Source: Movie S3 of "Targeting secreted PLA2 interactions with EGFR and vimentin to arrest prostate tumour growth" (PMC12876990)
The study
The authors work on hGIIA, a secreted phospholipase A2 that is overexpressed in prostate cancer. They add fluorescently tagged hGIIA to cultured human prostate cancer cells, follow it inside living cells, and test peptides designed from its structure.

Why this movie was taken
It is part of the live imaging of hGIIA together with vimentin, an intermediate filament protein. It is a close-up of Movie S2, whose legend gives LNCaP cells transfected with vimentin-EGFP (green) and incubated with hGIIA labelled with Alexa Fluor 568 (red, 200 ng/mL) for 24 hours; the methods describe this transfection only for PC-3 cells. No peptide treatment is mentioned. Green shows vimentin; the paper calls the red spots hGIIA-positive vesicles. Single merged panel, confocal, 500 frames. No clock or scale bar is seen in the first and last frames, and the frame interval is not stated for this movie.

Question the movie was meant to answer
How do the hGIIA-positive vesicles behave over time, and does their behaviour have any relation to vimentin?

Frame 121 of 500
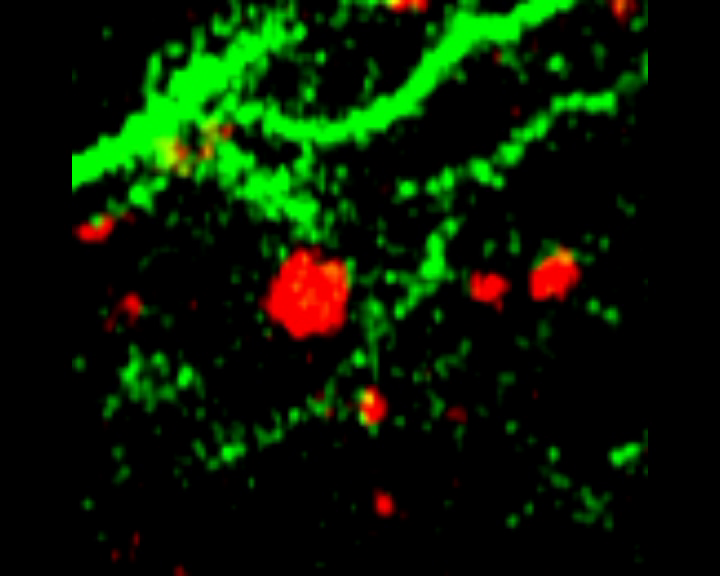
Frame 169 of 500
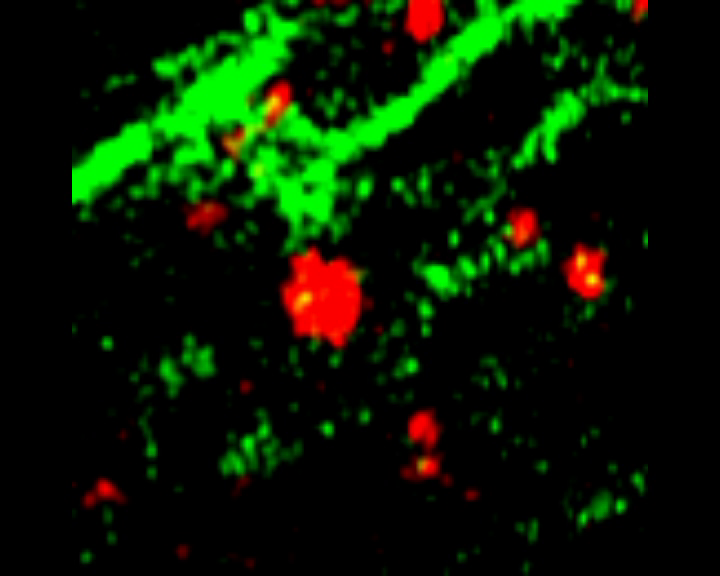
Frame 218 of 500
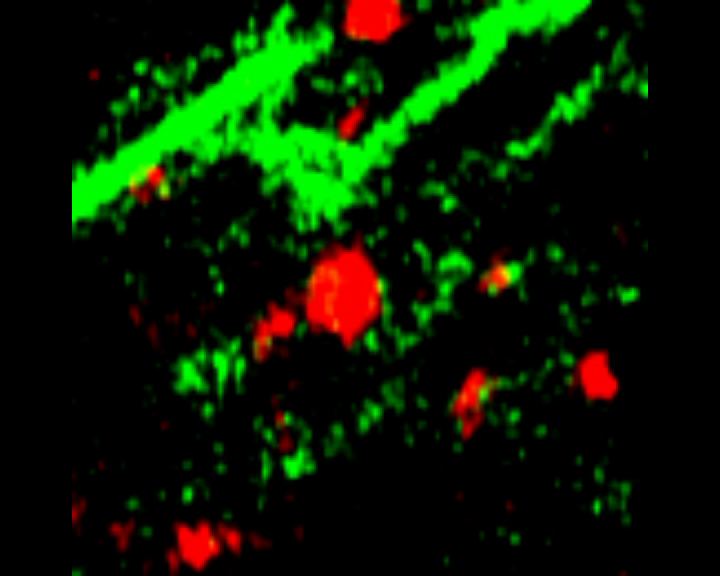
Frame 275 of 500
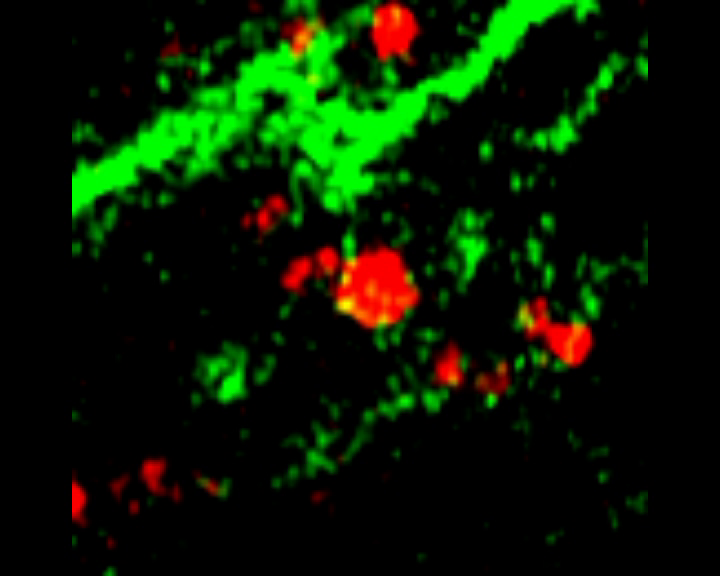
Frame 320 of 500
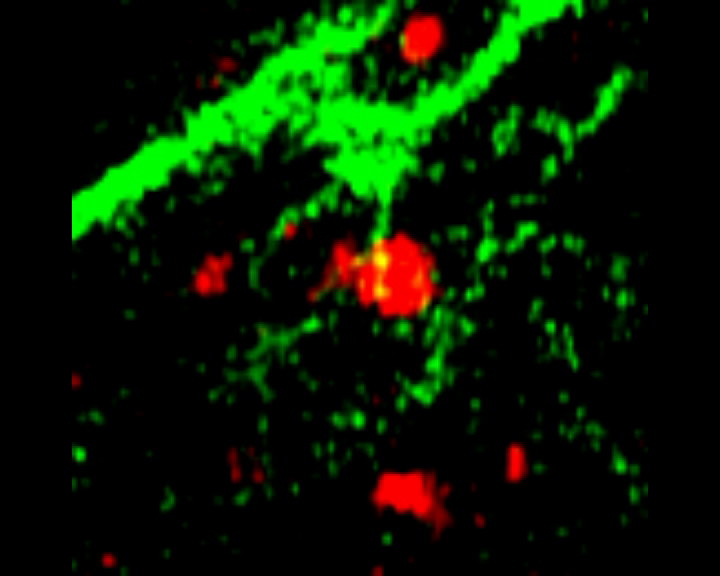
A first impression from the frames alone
Size-dependent gating: a large hGIIA vesicle waits at the vimentin notch for hundreds of frames, whereas small vesicles cross in a few. Seen: a large hGIIA vesicle lies in the pocket above the junction in nearly every sampled frame from about 115-129 to 400. It is probably one object, although it is partly cut by the field edge early on. It then sinks into the vimentin (414-442) and emerges on the inner side (457-462). Small vesicles crossed the same region in about seven frames (218-224, 342-348), and the largest body never crosses. Inference: the mesh may act as a sieve or gate, passing small carriers readily and a large one only when the mesh rearranges. This would give vimentin a role that an average speed-versus-overlap test would miss, because that test pools all sizes. Alternatives are a vesicle with no motor engaged until frame 400, or passage above or below the mesh.

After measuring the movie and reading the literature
One slow vesicle crossing, not shown a gate
In one cell, one vesicle about 1 µm wide stayed beside a vimentin bundle for about 300 frames and then ended up on the other side while three small ones passed quickly, but with a single large crossing, a small vesicle that also waited about 100 frames and no visible gap opening, a size gate is not supported.

What cannot be tested comes first. A gate needs several large and small crossings, depth information, a microtubule label and vimentin removal. These files hold one large crossing in one cell, in a single view with clipped green.

The sequence itself is real. A vesicle about 1.0 µm across lies 1.2-1.5 µm outside the vimentin ridge for most of frames 140-290, moves closer, overlaps the bundle at about 409-423 and is on the inner side by about 457-464. Its passage takes about 40-50 frames; three small crossings take about 7-12. So 1 of 1 large was slow and 3 of 3 small were fast, which is the contrast the first reader saw. A second 1.0 µm vesicle also stayed outside for its 124 tracked frames. These facts lean towards a gate.

Other facts weaken it. In the uncropped recording, Movie S2, no vesicle of final size arrives. Two small spots meet in the pocket at 108-110, part at 118, and one remains and brightens by 136. Fusion, apposition and focus are not separated. A small vesicle enters the same junction at 366-372 and waits about 100 frames, longer than the large one's passage (identity by eye). Long waiting is thus not confined to large vesicles, though this one was not seen to cross.

The vimentin shows no opening: strip brightness is 200-201 at 400-460 and 189-202 at 240-340. This test is weak because the strip follows the brightest path. More telling, green increases over the vesicle during the crossing, from 6-42 to 114-144, as over a small crosser. Passage above, below or along the bundle fits better than passage through a cleared hole, but this is inference.

The largest body is no test: it sits about 3.1 µm from the ridge and hardly moves. Size does not predict displacement in S1 (rho 0.13) or S2 (rho 0.09). Near the ridge in S3 larger spots were somewhat slower, from few tracks.

What stands is restraint of one vesicle: 0.48 µm in 30 frames against 1.25 µm for an equal-sized neighbour near the same bundle. Why it left at about frame 400 is unknown; motors are plausible and unlabelled.

The source paper already reports caging, docking, fusion and stationary vesicles, and related restraint is published for caveolin-1 vesicles and suggested for lysosomes. Only one individual crossing and its timing is left as unreported.

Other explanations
1. Size gate, about 0.1. For: 1 slow large against 3 fast small crossings; a second 1.0 µm vesicle stayed on the outer side in its 124 tracked frames; the largest body never crosses; slower large spots near the ridge in S3. Against: N = 1 large crossing; a small vesicle waits about 100 frames in the junction; green overlaps the crossing vesicle; no size-mobility relation in S1 or all of S2. The largest body is about 3.1 µm from the ridge and moves 0.14 µm per 10 frames, so it never tests a gate.
2. Motor engagement on unlabelled microtubules as the reason for leaving at about frame 400: about 0.5 (can be part of the best explanation). For: late onset; three similar-sized vesicles away from the ridge move 0.6-0.7 µm per 10 frames. Against: no microtubule label, untested.
3. Caging by the surrounding vimentin without a size threshold: about 0.4 as contributor. For: 0.48 µm per 30 frames against 1.25 µm for track 353, of equal size and also near vimentin. That same comparison shows that being near vimentin does not always immobilise.
4. Contact with the small vesicle triggers descent: about 0.1. For: contact at about 378 and 396-411. Against: one event; contact with another small one at 341-343 was not followed by passage.
5. Drift, splice or identity error: under 0.1. Linked with gaps of at most 3 frames and checked by eye; the last stretch (430-464) is by eye and a second coarse tracker.
Probabilities overlap and do not sum to 1.

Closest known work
Nearest: the source, PMC12876990 (opened): same recording, reports caging, docking, fusion and stationary vesicles. What is left as new is only an individual crossing with its timing, N = 1.
PMC7650580 (opened, passages): vimentin physically restrains caveolin-1 vesicles and its loss raises motility. Same kind of restraint; different cargo; no size gate in the passages read.
PMC12237251 (opened, passages): pulling vimentin displaces lysosomes briefly, possibly by entrapment in its mesh. Perturbation, not a crossing.
PMC12989643 (opened, passages; review): vimentin cages and dynamic scaffolds, including melanosome cages.
PMC10505911 (opened, passages): vimentin and RNF26 retain ER and endolysosomes near the nucleus; a tether.
PMC5461480 and PMC13222947: search abstracts only, not opened.

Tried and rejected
Size versus displacement. S3, within 60 px of the ridge: 0.68-0.69 µm (<1000 px²) versus 0.46 µm (1000-3200 px²); at 60-120 px: 0.26 and 0.56 versus 0.27 and 0.29; beyond 120 px: 0.34-0.48 versus 0.61-0.62. The near-ridge direction goes against my reading; the largest class has only 7 tracks near the ridge, including the focal one. S1: rho 0.13 overall, 0.22 (p 0.06) in the vimentin-rich half, opposite to a gate. S2: 0.29 (p 0.008) at low green and -0.12 (p 0.31) at high green; that contrast leans towards a gate, not significantly. Track length rises with size (rho 0.36-0.39), probably from detection.
Mesh opening: none found, but the strip follows the brightest path and clipped green hides thin gaps, so weak evidence.
Automated crossing counts missed the small crossings at 218 and 342 that are visible by eye, and track 93 flips sign at the ridge end, so crossings were not counted exhaustively.
Fusion at 108-110: spots part at 118, and intensity varies widely from frame to frame, so fusion is not claimed.

